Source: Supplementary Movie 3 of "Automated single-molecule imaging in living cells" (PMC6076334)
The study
The authors build a robotised TIRF microscope that feeds immersion oil, focuses, finds cells and tracks single fluorescent molecules in multi-well plates. Their main test case is EGFR-GFP in cultured CHO-K1 cells.

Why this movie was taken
It demonstrates the autofocusing procedure. It is a single grey panel from the microscope camera, taken by surface reflection interference contrast (SRIC), which images reflected light at the glass and the basal surfaces of cells, not a fluorescent marker. An iris lies in a plane conjugate to the upper surface of the cover slip, so its image is used as the focus reference. The objective is scanned in Z: a coarse scan (2.5 µm steps) judged by a trained neural network, and a fine scan (about 32 nm steps over about 3.5 µm) scored by image sharpness. Red squares are regions the software places on the iris edge; the printed evaluation value is the sharpness score (above 1 means high sharpness). Printed text gives the software's status. The cell line (probably CHO-K1), treatment, time scale and scale bar are not stated for this movie.

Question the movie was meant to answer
How do the image and the software's focus readout change as the objective moves in Z?

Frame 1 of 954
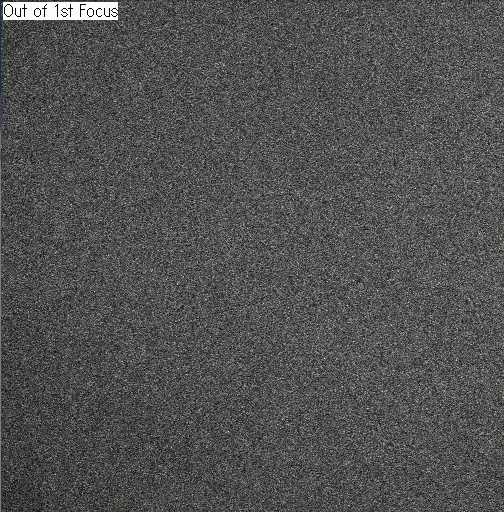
The system is a layer of adherent cells, probably CHO-K1, whose basal membranes rest on a cover slip. In other adherent cells, integrin-based contacts hold parts of that membrane within tens of nanometres of the glass, while the rest arches higher over a thin film of medium. SRIC needs no label: light reflected at the glass interferes with light reflected at the basal membrane, so close contacts generally look dark and changes in the gap alter the brightness. The same membrane carries EGFR in the authors' main assay, and TIRF excites fluorophores only within roughly 100–200 nm of the glass, so single receptors can be followed only if the objective is focused on this interface. The movie tests whether the software can find that plane, first by coarse steps and then by fine ones, using the iris image as a reference that does not depend on the cells.

At present the basal membranes are not resolved. The frame holds only grainy noise over a faint, broad shading, with no cell outline, adhesion pattern or iris edge, and the software reports "Out of 1st Focus". The focal plane probably lies micrometres or more from the glass surface, so this frame cannot tell us whether cells are present, how they are spread or whether they are healthy.

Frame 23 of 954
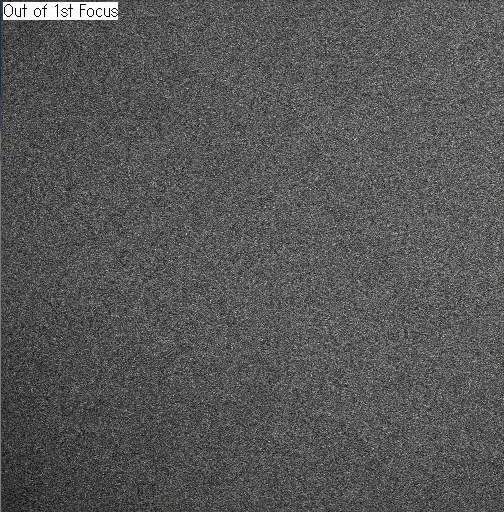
The basal membranes remain unresolved, and no cell outline, adhesion pattern or iris edge has emerged from the noise. The only change is a slightly steeper, smooth shading across the whole field, with one corner darkening relative to the opposite side. It is far too broad to be a cell margin or an adhesion, and a real change in the gap between membrane and glass should be local to individual cells. More likely the reflection from the glass is still heavily blurred and is being redistributed as the objective moves in its coarse scan, perhaps with the iris shadow beginning to gather at that corner.

The software still reports "Out of 1st Focus", which fits a focal plane still well away from the glass. Coarse 2.5 µm steps are much larger than the membrane–glass gap, so nothing can yet be said about cell attachment or spreading.

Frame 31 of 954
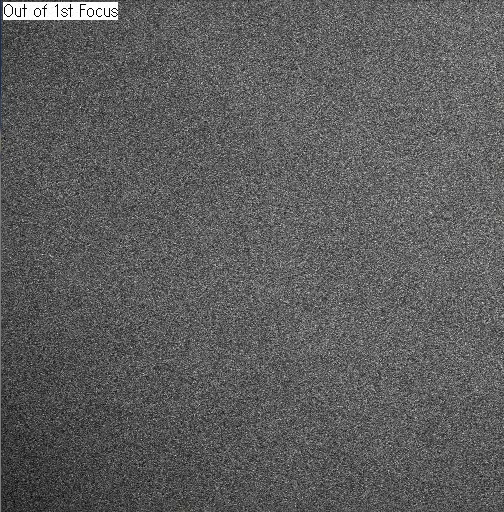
The basal membranes still cannot be read: no cell margin, close contact or interference fringe rises above the noise, and the software still reports "Out of 1st Focus". The shading has steepened a little further. The whole field looks slightly brighter, but the side away from the dark corner brightens most, so relative to it the dark corner falls from about 68% to 63%, and the flank above that corner also lags a little. A cell spreading or peeling from the glass would change the membrane–glass gap within its own footprint, whereas this drift is smooth and broader than any recognisable cell, so it probably comes from the objective's movement.

The steepening shadow is compatible with the earlier guess about the iris, but without a defined edge uneven illumination explains it equally well. The adhesion state of the cells therefore remains unknown, and the lack of contrast should not be taken as a lack of attached cells.

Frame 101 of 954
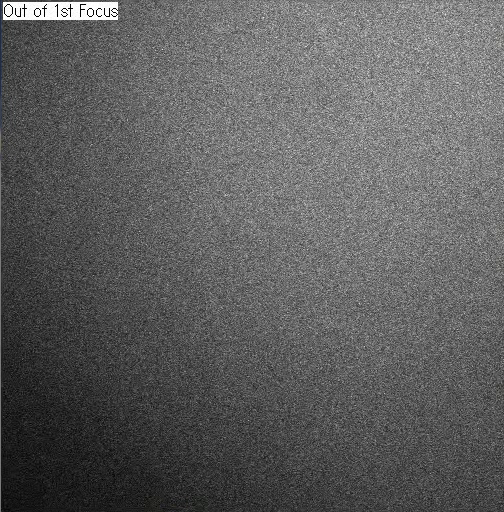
The cells' basal membranes remain unresolved, but the reflected light that must eventually reveal them is becoming more concentrated. The shadow deepens and widens from its corner while the opposite side brightens, step after step throughout the interval, until the dark corner has only about a quarter of the bright side's signal. Uneven illumination alone should not steepen like this, so the iris is now the likelier source: its blurred image is probably tightening as coarse steps bring the focal plane toward the glass–medium interface. Cells detaching or spreading would instead alter the membrane–glass gap in patches matching their footprints.

A few small dark specks were distinct for a single coarse step partway through and then blurred away. They were probably particles at another depth crossing focus, and should not be read as adhesions. With no cell margin or fringe, and the software still reporting "Out of 1st Focus", attachment remains unknown.

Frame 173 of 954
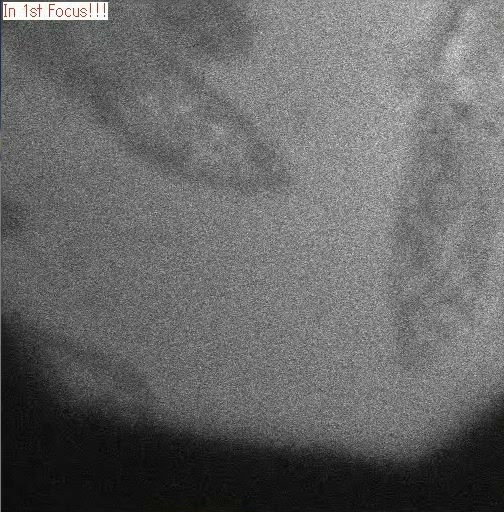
The cells are attached and spread: their basal membranes now show as separate footprints on the glass with bare cover slip between them. One cell tapers to a point, another is long and narrow, and parts of others lie at the field margins and beside the iris. They did not spread during this interval. Diffuse dark patches appeared first where the footprints now lie, then sharpened abruptly as the software switched to "In 1st Focus!!!", so the coarse scan brought existing cells into view.

The tapered cell has a darker rim around a brighter, mottled interior. This probably means its margin lies close to the glass while the central membrane arches higher, although light reflected from inside the cell could add to the mottling. The edges are still soft, so individual adhesions cannot be identified.

The corner shadow has become a straight-sided, angular boundary crossing the field regardless of cell outlines, which confirms it is the iris.

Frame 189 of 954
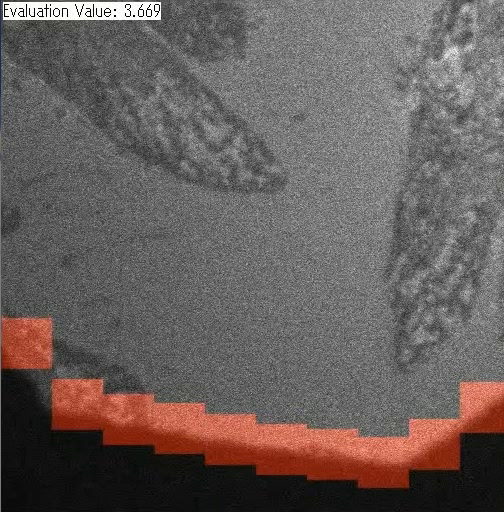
The cells' basal membranes now appear as uneven sheets held at varying heights above the glass. In the tapered cell and the long cell, dark patches and short, winding streaks alternate with brighter gaps, probably marking where membrane lies closest to the cover slip and where it lifts over medium. Reflections from inside the cell could contribute, and without an adhesion marker the dark patches cannot be called focal adhesions.

The texture appeared abruptly after a stretch with almost no change, while the footprints kept their positions and shapes. Refocusing therefore explains it better than remodelling of contacts. Dark patches run through the tapered cell's interior, so my earlier picture of a close rim around a raised centre was too simple.

The evaluation value is 3.669, confirming high sharpness along the iris edge. Some scoring regions also cover a cell, whose texture might contribute. With membrane and iris sharpening together, the iris looks like a valid guide to the plane where EGFR would be imaged.

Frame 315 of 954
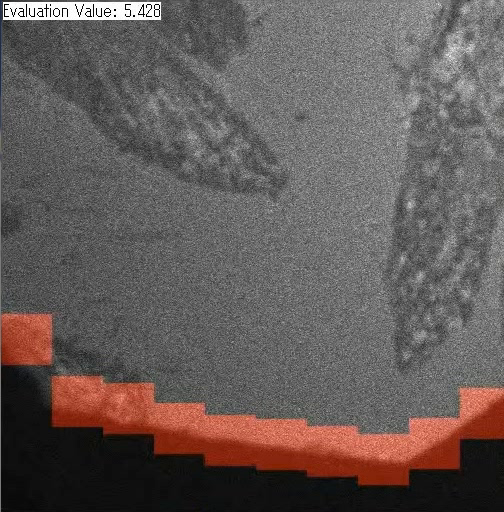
The cells stay attached, with their footprints essentially unchanged, while the optical section through their basal region shifts. Membrane texture fades in one abrupt jump as the evaluation value drops from 3.669 to 1.950, then recovers gradually as the score climbs unevenly to 5.428. Both cells and the iris edge soften and sharpen broadly together, so refocusing explains this better than cells loosening and re-adhering: the objective has probably jumped to the start of its fine scan and is now climbing in about 32 nm steps.

The recovered texture is not quite the earlier one: in the long cell, many winding streaks have given way to brighter grains on a darker background. These could be raised membrane or reflective structures just inside the cell; some real remodelling is possible, but the elapsed time is unknown. My earlier reading of dark patches as probable close contacts was therefore too firm, because the pattern depends on focus.

Texture was crisper at 3.669 than at a later, similar score, so iris sharpness tracks the basal interface only approximately. A small dark nub has appeared at the tapered cell's tip, where the first sharp image showed none; it is still too small to call a protrusion.

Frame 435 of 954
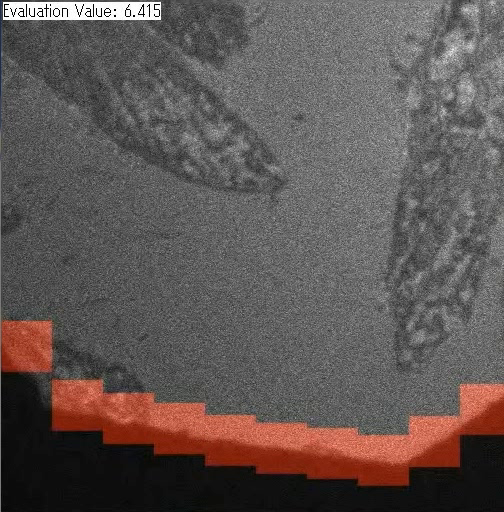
The cells stay attached and spread while the optical section settles onto finer detail of their basal region. The long cell's isolated bright grains gradually merge into winding bright bands between dark streaks, and the tapered cell's mottling and margin sharpen alongside, with both footprints unchanged. Local remodelling would hardly sharpen separate cells together, so fine focusing remains the better explanation. The bands probably mark membrane arched over medium between closer contacts, though reflections from inside the cell could add to them.

Short, thin projections now stand out beside the upper part of the long cell, and the nub at the tapered cell's tip has lengthened into a thin process, either a filopodium or a retraction fibre. I was too cautious about it. It lengthens mainly early in the interval, while focus is also improving, so growth and better resolution cannot be separated.

The score peaks at 8.150, then swings between about 4.6 and 7.4 before ending at 6.415, while membrane texture rises smoothly to a broad plateau. The scatter from step to step hides the exact peak, but the objective has probably just passed the iris's sharpest plane, with the basal membrane still within the depth of focus.

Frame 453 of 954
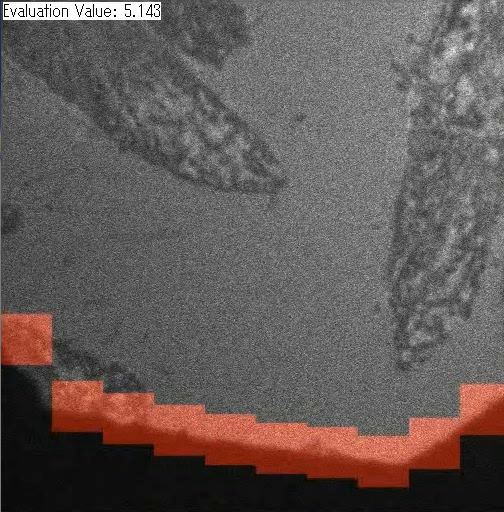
The cells remain attached and their basal architecture is almost unchanged, because the optical section has moved by only about two fine steps, probably some 60 nm. The tapered cell keeps its bright mottling inside a dark margin, and the long cell keeps its winding bands; membrane contrast falls by only a few per cent. Peeling or retraction would probably shift the margins or clear part of a footprint, and neither happens.

The process at the tapered cell's tip and the short projections beside the long cell stay as dark as before and in the same places, which supports reading them as real membrane processes, though their type is still unknown.

The score falls from 6.415 through 6.284 to 5.143. That is no larger than the scatter between neighbouring steps just before, so on its own it does not prove that the objective has passed the iris's sharpest plane. The nearly constant membrane texture shows that the basal membrane remains within the depth of focus.

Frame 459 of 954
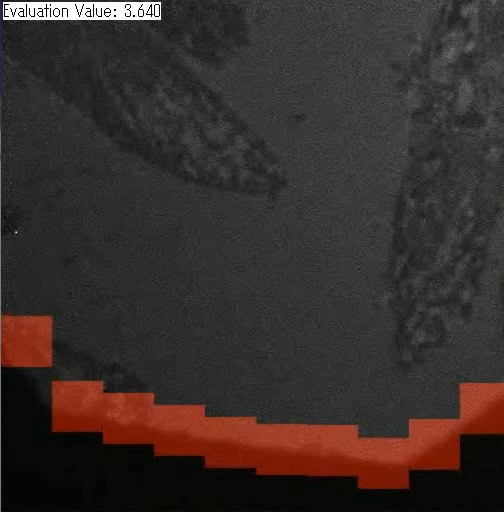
The cells stay attached and spread, and the abrupt darkening here belongs to the display rather than to their adhesion. Bare cover slip, cell footprints and even the iris shadow drop together to about half, just as a single very bright point appears on the bare glass. The automatic contrast, which a companion movie of this run shows switched on, has probably rescaled the picture to that point. A wider membrane–glass gap would alter reflection only beneath cells.

Relative to the bare glass, the basal texture of both cells is as strong as before and keeps its pattern: the tapered cell's mottling, the long cell's winding bands, the tip process and the short projections are all still there, only harder to see. Membrane contacts and focus have therefore changed little; the objective has probably moved a single fine step of about 32 nm.

The score falls to 3.640. With no matching loss of membrane detail, this drop is better taken as scatter, or as an effect of the dimming, than as a measure of distance from the basal membranes.

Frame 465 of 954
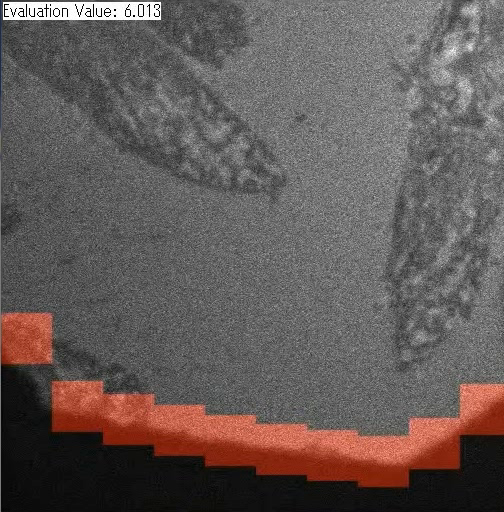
The cells are still attached with the same outlines, and their basal detail is easy to see again because the display has recovered. Bare cover slip, footprints and iris shadow brighten together in one abrupt step, at the same moment as the single bright point on the glass disappears, so this reverses the earlier rescaling of the picture. Re-adhesion would change reflection only beneath the cells.

The tapered cell again shows coarse bright mottling out to a dark rim, and the long cell's winding bands stand out in its lower part. The tip process and the short projections beside the long cell are in the same places as before the dimming, so their apparent fading was lost contrast and not retraction.

The score rises from 3.640 to 6.013, but the membrane pattern relative to bare glass hardly changes and the objective has probably moved only one fine step. Refocusing therefore contributes little, and the jump in score says more about the readout's scatter, perhaps with some effect of the dimming, than about the cells.

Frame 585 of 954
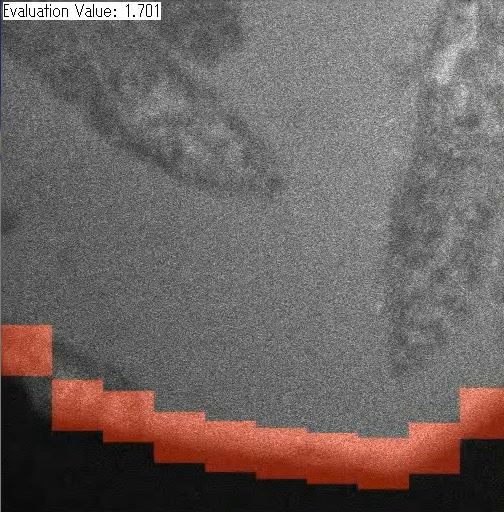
The cells remain attached and spread while the optical section leaves their basal membranes, over about 17 fine steps, or roughly half a micrometre. In the tapered cell, fine mottling gives way to a diffuse pale interior inside a broad dark border, and the long cell's winding bands dissolve into coarse patches. The cell beside the iris blurs too, and all outlines stay put, so defocus explains this better than shared loss of contacts. The tip process and the projections beside the long cell fade without visibly shortening.

Membrane and iris do not blur in step. Streaky texture stays fairly crisp as the score first drops from 6.013 to about 3, then softens, mostly later, as the score reaches about 1.5–1.7. The sharpest membrane plane is therefore probably slightly offset from the iris's. A score above 1 clearly does not guarantee that the basal membrane is resolved.

In the upper long cell, several bright spots merge into one elongated patch that stays bright while nearby texture blurs. It may reflect from structures deeper inside the cell, although defocused membrane reflections remain possible.

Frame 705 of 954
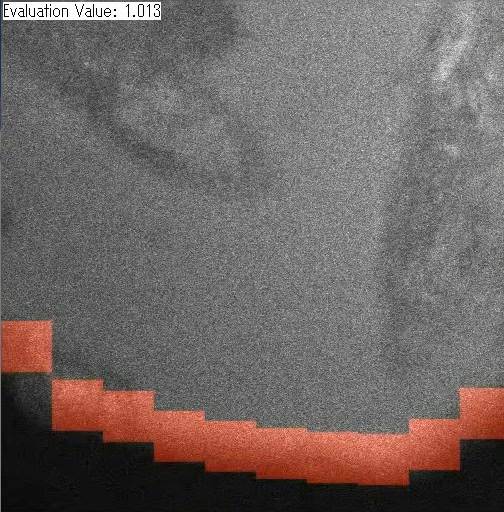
The cells remain attached while the optical section moves about another 0.6 µm from their basal membranes, probably upward into the cell bodies. The tapered cell's tip and margin dissolve into a diffuse dark band around a nearly featureless interior, and the long cell's lower end fades into the bare glass. The cell beside the iris also fades, and no margin visibly withdraws, so increasing defocus still explains this better than detachment.

The long cell's bright elongated patch stays distinct, and a compact bright spot emerges below it around the middle of the interval. Structures that gain definition as the basal texture is lost strengthen the earlier suggestion of reflections from deeper in the cell, perhaps organelles or folds of the upper membrane, though nothing here identifies them.

The score falls from 1.701 to about 1.0 early, then merely fluctuates between 0.944 and 1.082 while the membranes keep blurring. Near this floor it no longer tracks distance from the plane needed to image EGFR.

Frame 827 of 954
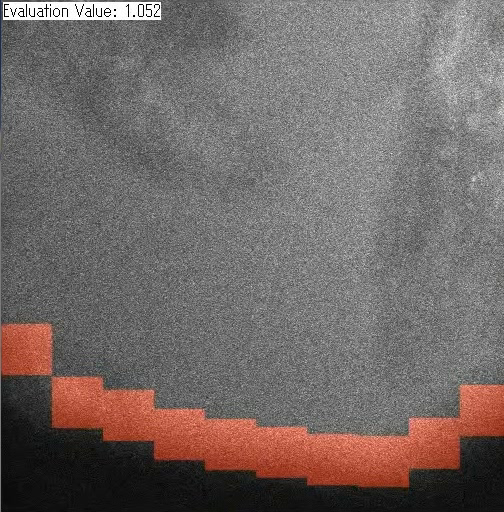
The cells probably remain attached while the optical section climbs further above their basal membranes. The tapered cell gradually fades to a faint broad shadow with no traceable tip, and the long cell's lower end all but merges with the bare glass. The iris shadow softens too, so defocus explains the loss better than detachment, although margins this blurred could no longer reveal a small retraction.

In the long cell, the bright elongated patch now spreads into a diffuse glow and the compact spot below it is lost, while small bright grains emerge farther in from the cell's edge. Reflectors gaining and losing definition at different moments suggest structures at several heights, perhaps organelles or upper-membrane folds in a thicker part of the cell. Vesicle movement could contribute, since the elapsed time is unknown.

The score only fluctuates between 0.918 and 1.056, ending close to its highest value (1.052) with the membranes at their most blurred. Near 1, it carries little information about the EGFR imaging plane.

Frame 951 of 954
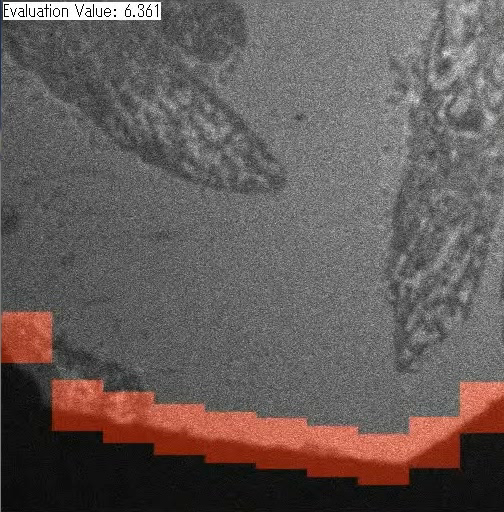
The cells stayed attached throughout: their basal membranes return abruptly within the same footprints, after a long stretch in which they were only broad shadows. Separate cells and the iris edge sharpen together, so the software has probably driven the objective back to its chosen plane; re-adhesion would not restore the iris as well.

The basal architecture returns only in part. The lower long cell recovers its winding bands and the tapered cell its mottling inside a dark margin, much as they looked near best focus, so contacts and raised membrane there were largely stable. The upper long cell does not: its bright patches and dark areas are arranged differently from every plane sampled in the fine scan, which points to real movement of membrane or internal structures there. Projections are again present beside it, but in an altered pattern. The tapered cell's tip process is missing although the membrane is as sharp as when it was visible, so it has probably retracted or moved.

While the score hovered between 0.929 and 1.052, the long cell's bright grains shifted little, which suggests no long-range vesicle transport. They are not seen at the basal plane, so they probably lie higher in the cell. The score of 6.361 now coincides with resolved membrane, where EGFR could be imaged by TIRF.

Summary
The system is a group of spread, adherent cells, probably CHO-K1, whose basal membranes face the cover slip across a thin, uneven gap. SRIC reveals this gap through interference between light reflected at glass and membrane. Frame numbers serve as times, because the real time scale is unknown. The cells were unresolved at frame 1, and by frame 173 blurred footprints had appeared as the software reported "In 1st Focus!!!". Membrane texture emerged by frame 189, was lost in one jump at frame 193, probably to the start of the fine scan, and recovered to show winding bands, a margin and fine projections by frame 435. The dimming at frames 459–463 was probably a display rescaling set off by one bright point. Texture blurred by frame 585 and became broad shadows by frame 827. By frame 951 the basal detail had returned within nearly the same footprints. The cells therefore stayed attached, and most changes reflect which optical section was sampled. Two changes probably do not: the upper long cell returned with a different internal pattern, and the tapered cell's tip process was gone. EGFR itself was never imaged.

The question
The movie answers the question clearly in qualitative terms and roughly in quantitative ones. Far from the interface, cells and iris are unresolved (frame 1); coarse focus reveals blurred footprints and the iris edge (frame 173). In the fine scan, membrane and iris sharpen as the score rises from 1.950 (frame 193) to 8.150 (frame 363), then blur as it falls (1.701 at frame 585; about 1 from frame 607). Both are sharp again at frame 951 (6.361). No Z is printed, but frames 193–935 hold 110 image steps, matching 3.5 µm in 32 nm steps. On that scale the score peaks roughly 0.8 µm into the scan and reaches its floor about 1 µm later. The match is imperfect: the score scatters widely between neighbouring steps, membrane texture peaks slightly later (around frame 407), and a score slightly above 1 can accompany unresolved membrane.

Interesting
First, winding bright bands between dark streaks return in the long cell's lower part at frames 435 and 951. They could mark stable membrane arches between closer contacts, perhaps organised by actin. I am moderately confident that they persist, but less so about their identity. SRIC at several wavelengths, with paxillin and actin markers imaged by TIRF, would test this.

Second, the tapered cell's tip process, visible from about frame 303 to about frame 520, is missing at frame 951 although the membrane is equally sharp. Projections beside the upper long cell persist in altered form. These could be filopodia or retraction fibres; retraction or movement of the tip process is likelier than defocus, with moderate confidence. Timed imaging at fixed focus with a membrane dye and fascin would help separate these.

Third, the long cell's upper part matches no plane of the fine scan when focus returns, whereas its lower part does. Something there probably moved, perhaps organelles near the membrane or membrane folds; bright grains seen only away from the basal plane suggest reflectors at several heights. Confidence is moderate for movement and low for identity. Timed confocal stacks with organelle and membrane dyes, matched to SRIC, would test this.

